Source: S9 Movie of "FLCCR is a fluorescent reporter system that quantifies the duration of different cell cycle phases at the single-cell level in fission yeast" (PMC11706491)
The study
The authors build a fission yeast (Schizosaccharomyces pombe) strain with four fluorescent markers to time cell cycle phases in single, unsynchronised cells, and use it to ask whether the MAP kinase Sty1 affects the cycle without stress.

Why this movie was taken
It is the solvent control for a drug experiment. Cells carry sty1-as, a Sty1 version that the drug 3-MB-PP1 can block; here only DMSO is in the medium, with no overnight pretreatment. Magenta: mCherry-Pcn1 in the nucleus (punctate during S phase) and mCherry-RitC at the cell membrane. Cyan: Sid2-GFP, spindle pole body and division site. Green: SynCut3-mTagBFP2, nuclear in mitosis, cytoplasmic in S and G2. Single panel, minimal medium (EMM), 30°C, maximum projection of a 3 µm stack (0.75 µm steps), one frame every 3 min. The caption says 10 h; the printed clock runs from 00:00 to 06:27 (h:min). Scale bar 10 µm.

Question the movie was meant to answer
How do individual sty1-as cells grow and pass through the cell cycle phases when given solvent only, and how long does each phase take?

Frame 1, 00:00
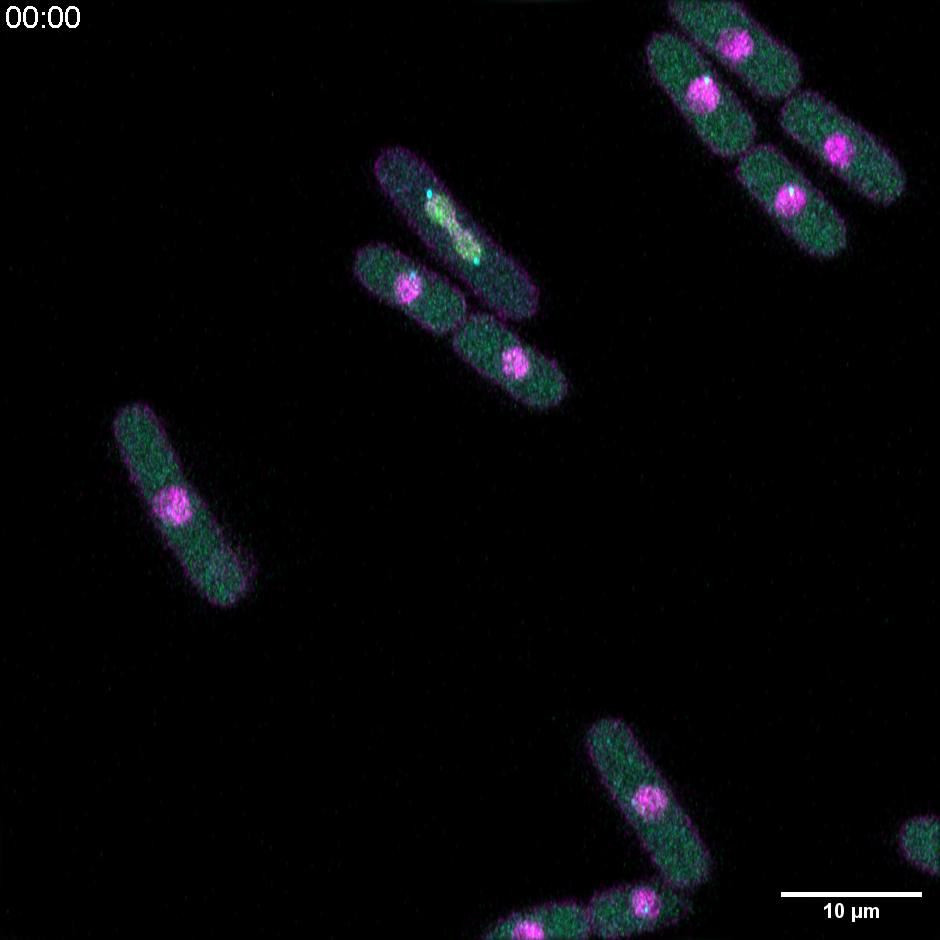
These are fission yeast, rod-shaped cells that grow at their tips and divide in the middle, with cell length helping to set when Cdk1 triggers mitosis. The nucleus divides inside an intact envelope, and because G1 is short in well-fed cells, S phase normally overlaps septation and most of the cycle is G2. The reporters follow this order: SynCut3 enters the nucleus in mitosis, Sid2 marks the spindle poles and then the division site, Pcn1 gathers into replication foci in S phase, and RitC outlines the membrane. Sty1-as should be active here, since DMSO does not block it, so this run supplies the baseline phase lengths for the inhibitor experiment.

The population is unsynchronised. One cell, about 16 µm long, is in anaphase B: its spindle is pulling the nucleus into a dumbbell about 6 µm from pole to pole, with Sid2 at both ends and SynCut3 concentrated in both lobes and depleted from the cytoplasm. Every other fully visible cell is in interphase, with cytoplasmic SynCut3 and one nucleus. The short end-to-end pairs, roughly 9 µm per cell, are probably recently separated sisters; the longer single cells are probably in late G2. Pcn1 is patchy in one short cell, but a single frame cannot establish S phase.

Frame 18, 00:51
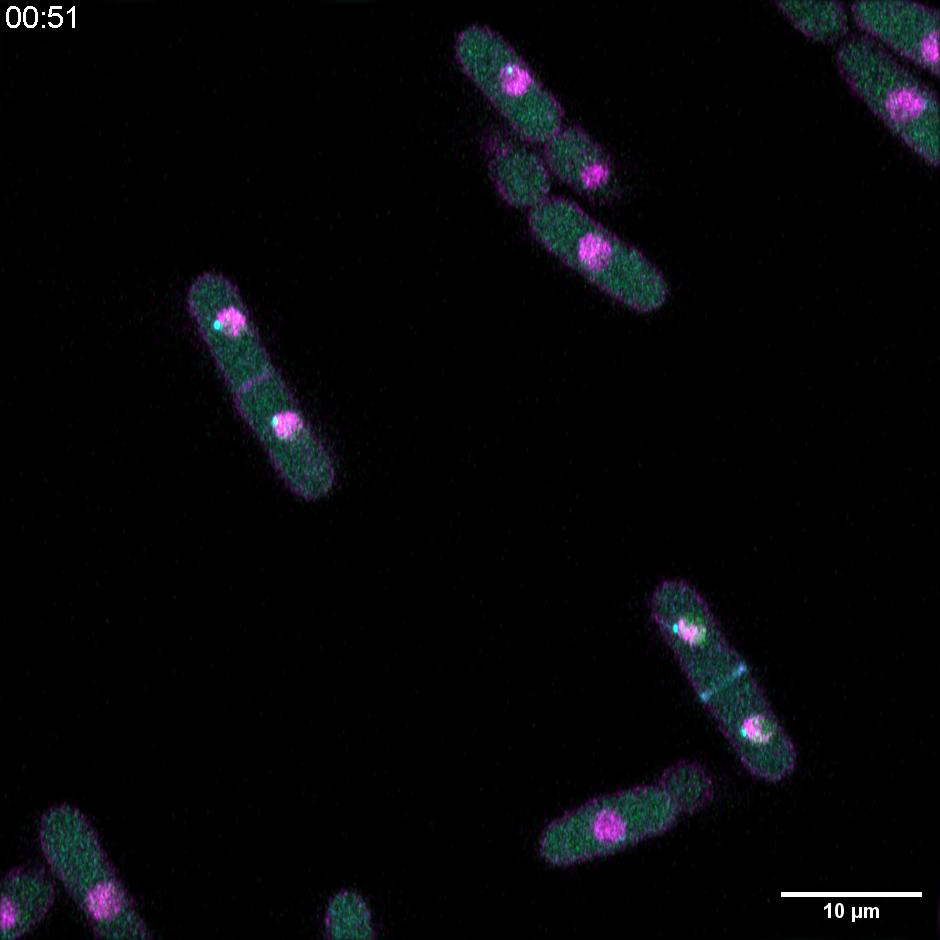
The two long cells I placed in late G2 have now divided their nuclei, which supports that reading. The first took SynCut3 into its nucleus between 00:09 and 00:18, as Cdk1 switched on, stretched the nucleus by 00:24 and had two nuclei by 00:27; its neighbour followed about 15 min later. SynCut3's return to the cytoplasm reports Cdk1 activity falling.

Sid2 appears at the division site only once the nuclei are apart. As the septation kinase, it probably drives ring constriction and septum synthesis there. It spans the second cell now, but left the first by 00:48, where RitC shows membrane crossing the middle, 30–39 min after SynCut3 entry. The original anaphase cell finished the same sequence, and its daughters are separating. Their Pcn1 became uneven around 00:12–00:33, before separation, consistent with S phase overlapping septation, though at this resolution compact nuclei could look similar. Other visible cells remained in interphase; some lengthened, though tilt affects apparent lengths.

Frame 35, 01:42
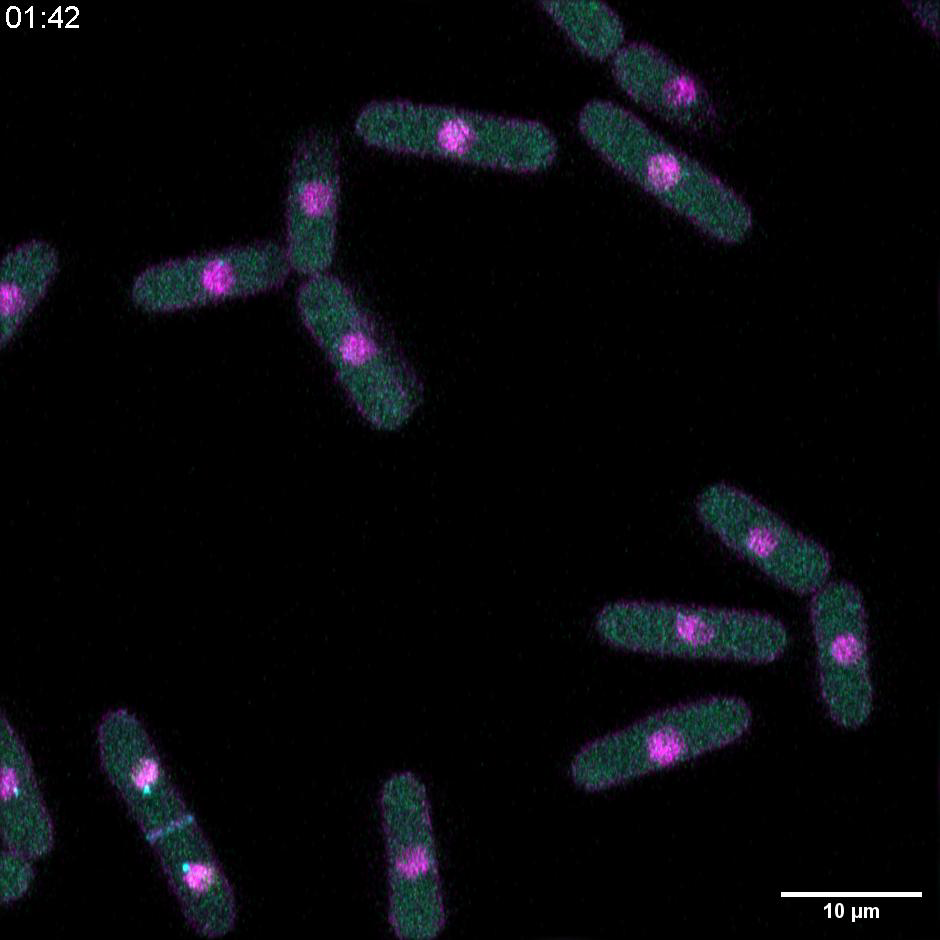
Both septated cells have now split into independent daughters, probably as glucanases digested the primary septum and turgor pushed the new ends outward. The first pair is notched and hinging by 01:03, about 45–54 min after SynCut3 entry; the second pair hinges at 01:12 and its new ends are rounding by 01:15, keeping roughly the same lag. Sid2 dims at the daughters' spindle poles after it has left the septum. That fits septation signalling shutting down, although Sid2 remains on the interphase pole in other work (PMC12132425), so dimming need not mean it has left. Their Pcn1 looks uneven around 01:09–01:18 and smoother now, so S phase may have ended, but foci are not resolved well enough to time it.

A third cell repeats the program: SynCut3 enters its nucleus between 01:09 and 01:18, the nucleus is stretched at 01:24 and divided by 01:27–01:30, and Sid2 now spans the division site as SynCut3 leaves.

Several tilted cells have lain flat, so much of their apparent lengthening is reorientation. One that was flat by 01:09 grew from about 12 to 14 µm, still with cytoplasmic SynCut3, as expected of G2.

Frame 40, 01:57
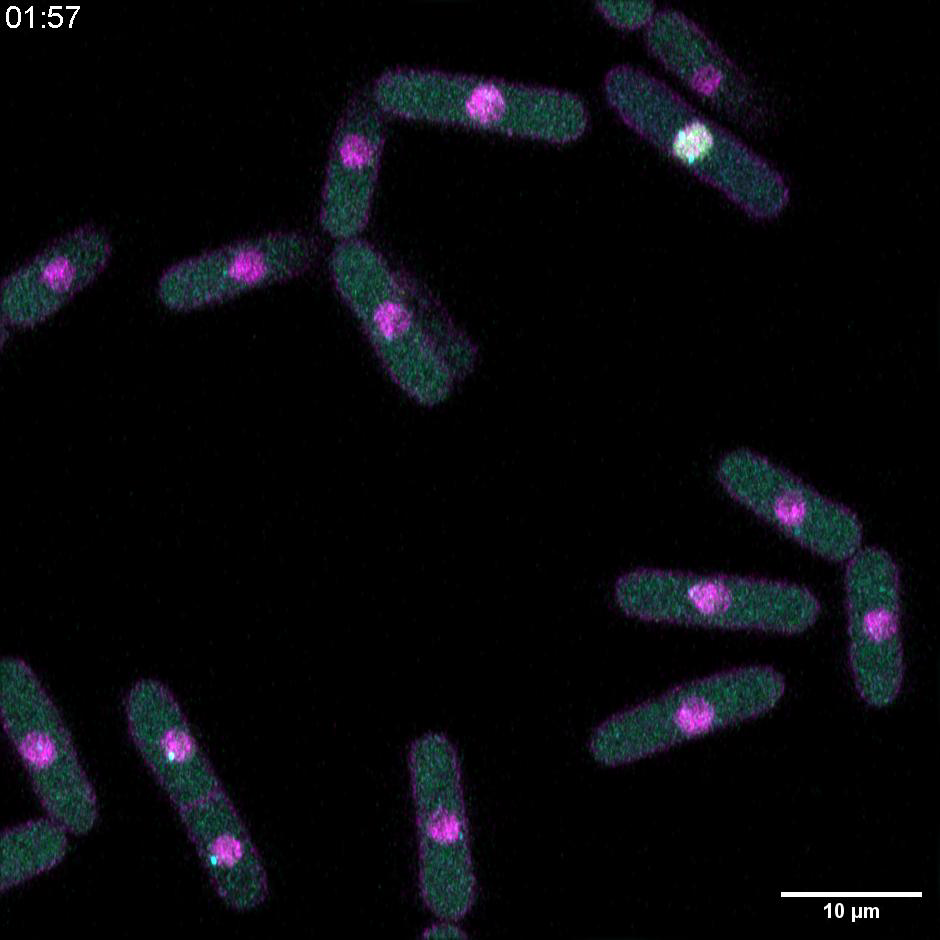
A fourth cell has crossed into mitosis, having reached roughly 15–16 µm in G2. SynCut3 starts to brighten in its nucleus at about 01:48–01:51, and by 01:57 it is strongly nuclear and the cytoplasm is depleted. Cdk1 probably drives this import by phosphorylating Cut3, as known for condensin in this yeast. The nucleus is still round, so no anaphase elongation has begun; Sid2 spots at its edge are probably spindle poles on a short spindle.

The third cell has finished closing its middle: Sid2 spans the site at 01:45 and is largely gone by 01:48, leaving RitC-marked membrane across it, about 30–39 min after SynCut3 entry and close to the first cell's timing. Sid2 remains at a pole in each half, so the septation pathway there outlasts Sid2's stay at the septum. The halves have not separated, and patchy Pcn1 fits S phase without proving it.

Several flat interphase cells grew about 0.7–1 µm with SynCut3 still cytoplasmic, as expected of G2.

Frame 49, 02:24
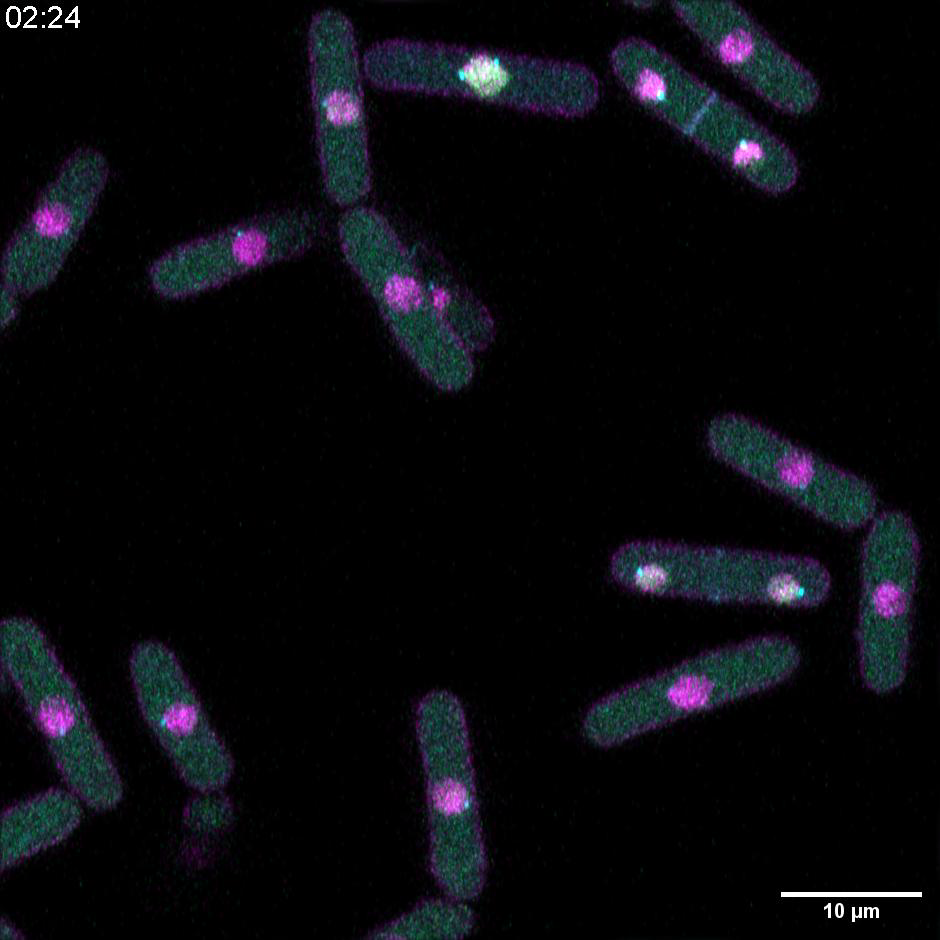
Three visible cells are now at successive mitotic stages. The fourth cell ran through anaphase: two nuclei at 02:06, Sid2 at its middle by 02:12, 21–24 min after SynCut3 entry. Sid2 now spans the septation site as SynCut3 returns to the cytoplasm. Its length stayed near 16.5 µm, fitting the known pause in tip growth during mitosis.

A fifth cell imported SynCut3 at about 02:00–02:06. Its Sid2-marked poles were still under 3 µm apart at 02:12, then reached about 6 µm at 02:18 and 11 µm now, roughly 0.9 µm/min. That slow-then-fast pattern fits a short metaphase-length spindle followed by anaphase B, where sliding midzone microtubules probably push the poles apart. A sixth followed at about 02:15, and its opposed Sid2 spots suggest a bipolar spindle. A tilted, partly hidden cell also had nuclear SynCut3 from 02:06, but cannot be timed.

The third cell's daughters hinge apart at about 02:06–02:12, 48–63 min after SynCut3 entry, near the earlier pairs' timing.

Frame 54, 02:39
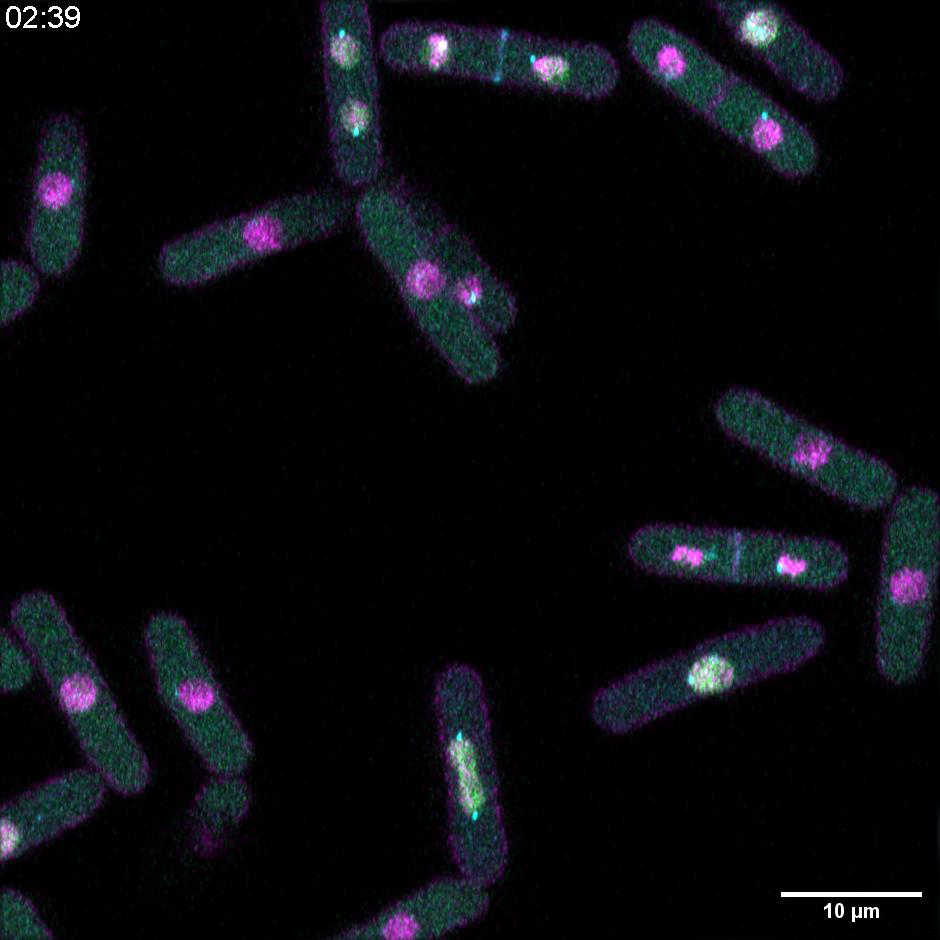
A burst of mitotic entries has joined the divisions already under way. SynCut3 enters the nucleus at about 02:27–02:30 in two more cells and 02:33–02:36 in a third, at roughly 14–17 µm, so Cdk1 probably switched on at similar sizes. The first two are now in anaphase; the third is still round, with a Sid2 spot at its nuclear edge. A partly visible cell at the edge followed by 02:39.

The sixth cell divided its nucleus by 02:30, and Sid2 reached its middle by 02:36, about 21 min after SynCut3 entry, matching the fourth.

In the fifth cell, the nuclei moved back from about 9.5 to 8 µm apart between 02:24 and 02:27, as Sid2 turned to face the septum. The spindle has probably disassembled, releasing its outward push. SynCut3 then left, and Pcn1 became compact and uneven, compatible with early S phase.

The fourth cell lost septal Sid2 by 02:33, leaving RitC-marked membrane; Sid2 stays bright at only one daughter's pole.

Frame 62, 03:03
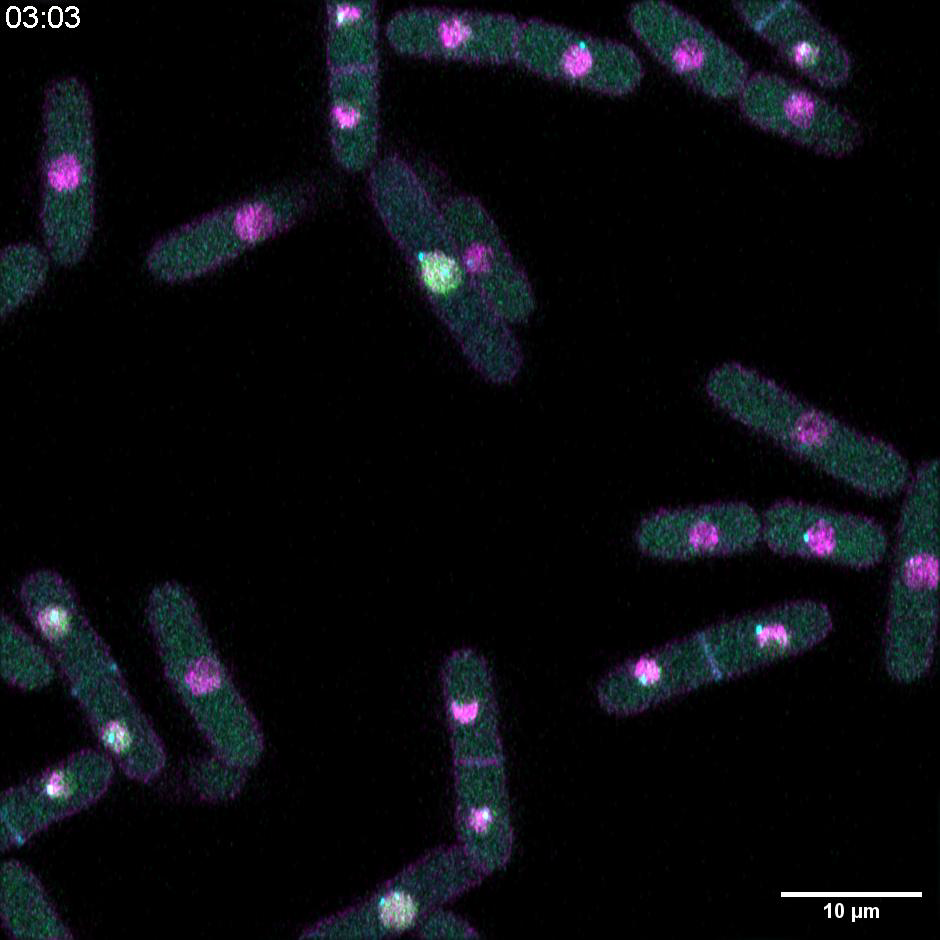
The program repeats in cell after cell with similar spacing. The ninth cell, still round at 02:39, had two nuclei by 02:48. Sid2 reached its middle at 02:51–02:54 as two cortical spots, then spread into a bar, compatible with a constricting ring followed by a growing septum. One of the 02:27–02:30 entrants acquired Sid2 at its division site by 02:48 and lost it by 03:03, leaving RitC-marked membrane 33–36 min after SynCut3 entry.

In both cells, Pcn1 filled rounded daughter nuclei first, then condensed into crescents as SynCut3 left. The fifth cell's compact Pcn1 became rounder and more even by 02:54–03:00, while its daughters rounded apart about 48–60 min after entry. This repeated order strengthens the S-phase reading, though individual foci remain unresolved. The fourth cell's daughters also separated.

Another cell entered mitosis around 02:42–02:48 and now has Sid2 spots at its middle. Two more imported SynCut3 by 03:00, so Cdk1 activation remains staggered across the population.

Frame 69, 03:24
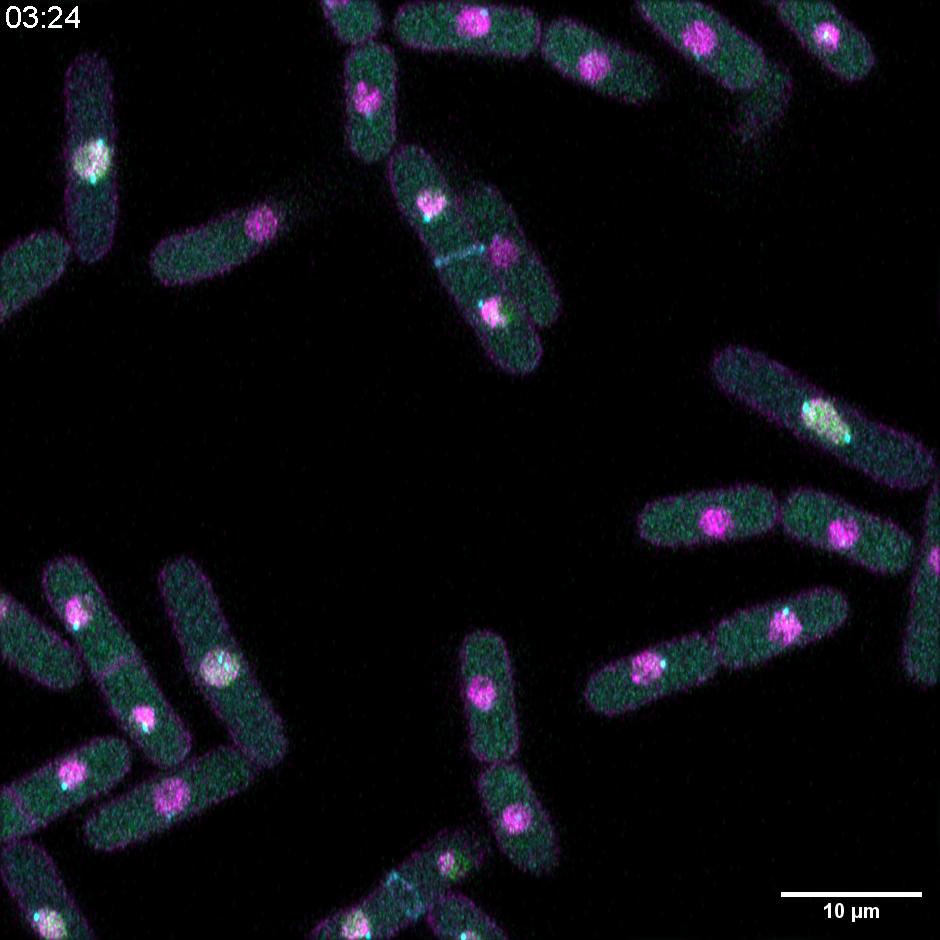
Cdk1 has probably switched on in another cluster of cells as the previous one finishes dividing. SynCut3 enters the nuclei of two cells between 03:12 and 03:18. One, about 15 µm long, still has a round nucleus; the other, about 18 µm, has an oval one with Sid2 poles nearly 4 µm apart, so anaphase is probably starting. A third cell, of about 16–17 µm, follows some 6 min behind: its nucleus began to brighten at 03:21 and is still only partly filled, so entry is staggered in size as well as time.

The two entrants seen by 03:00 both divide their nuclei. The central one goes from oval nucleus to two separated nuclei in about 6 min, consistent with rapid anaphase B, and Sid2 reaches its middle by 03:18.

The ninth cell loses septal Sid2 by 03:12 and its daughters hinge apart by 03:24, about 48–51 min after entry; a 02:27–02:30 entrant separated by 03:18, at much the same lag. That pair's Pcn1 crescents become rounder and more even around separation, compatible with S phase ending.

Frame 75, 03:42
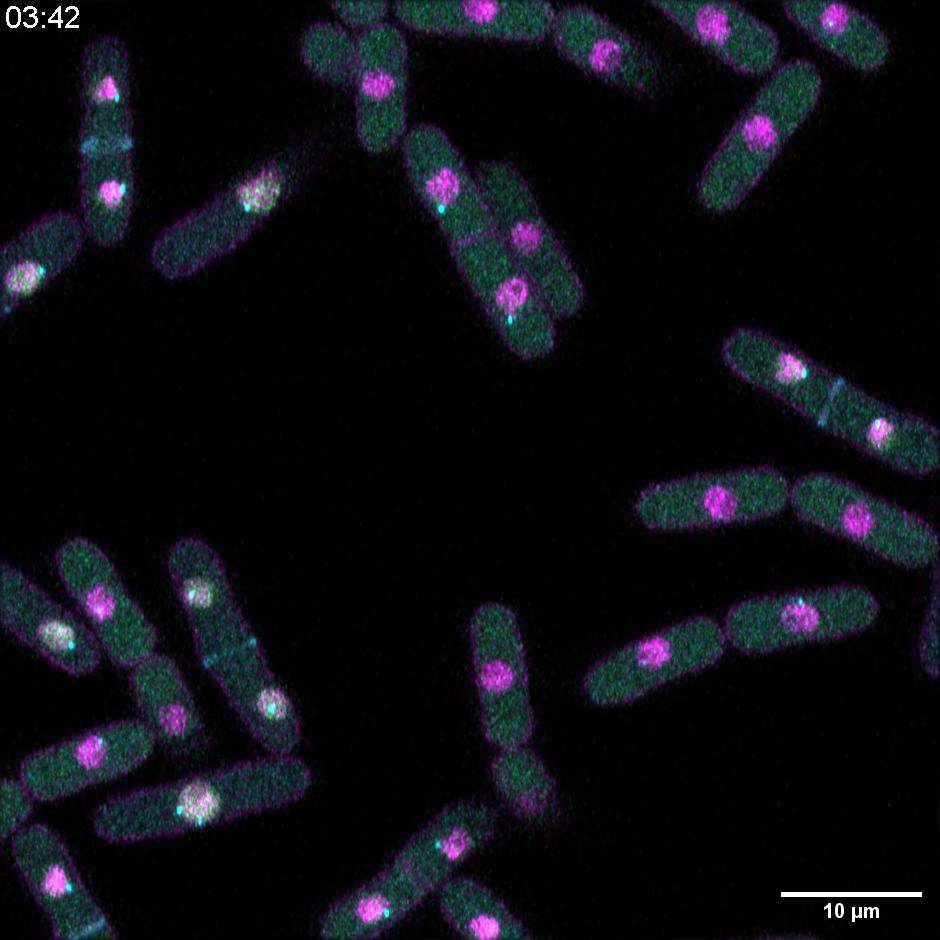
Three cells now complete nuclear division with the same internal timing despite entering mitosis at different lengths. The long, oval-nucleus cell went from poles nearly 4 µm apart at 03:24 to about 10 µm by 03:30; its smaller contemporary split its round nucleus in the same 6 min. The third, which entered about 6 min after them, filled its nucleus by 03:27–03:30, held it round until 03:30, then drove its Sid2-marked poles from about 4 to 11 µm between 03:33 and 03:39. This supports a short spindle waiting, probably for chromosome attachment, before rapid anaphase B. Sid2 reaches all three middles by 03:33–03:42, about 18–24 min after entry, so the later entrant keeps its 6 min delay but adds nothing to it.

The central pair loses septal Sid2 by 03:36, keeping it at the poles. Another septated pair hinges apart by 03:33, and its Pcn1 becomes rounder, compatible with S phase ending.

Cdk1 probably switches on in further cells: SynCut3 is filling two more nuclei by 03:39, one in a cell about 16 µm long.

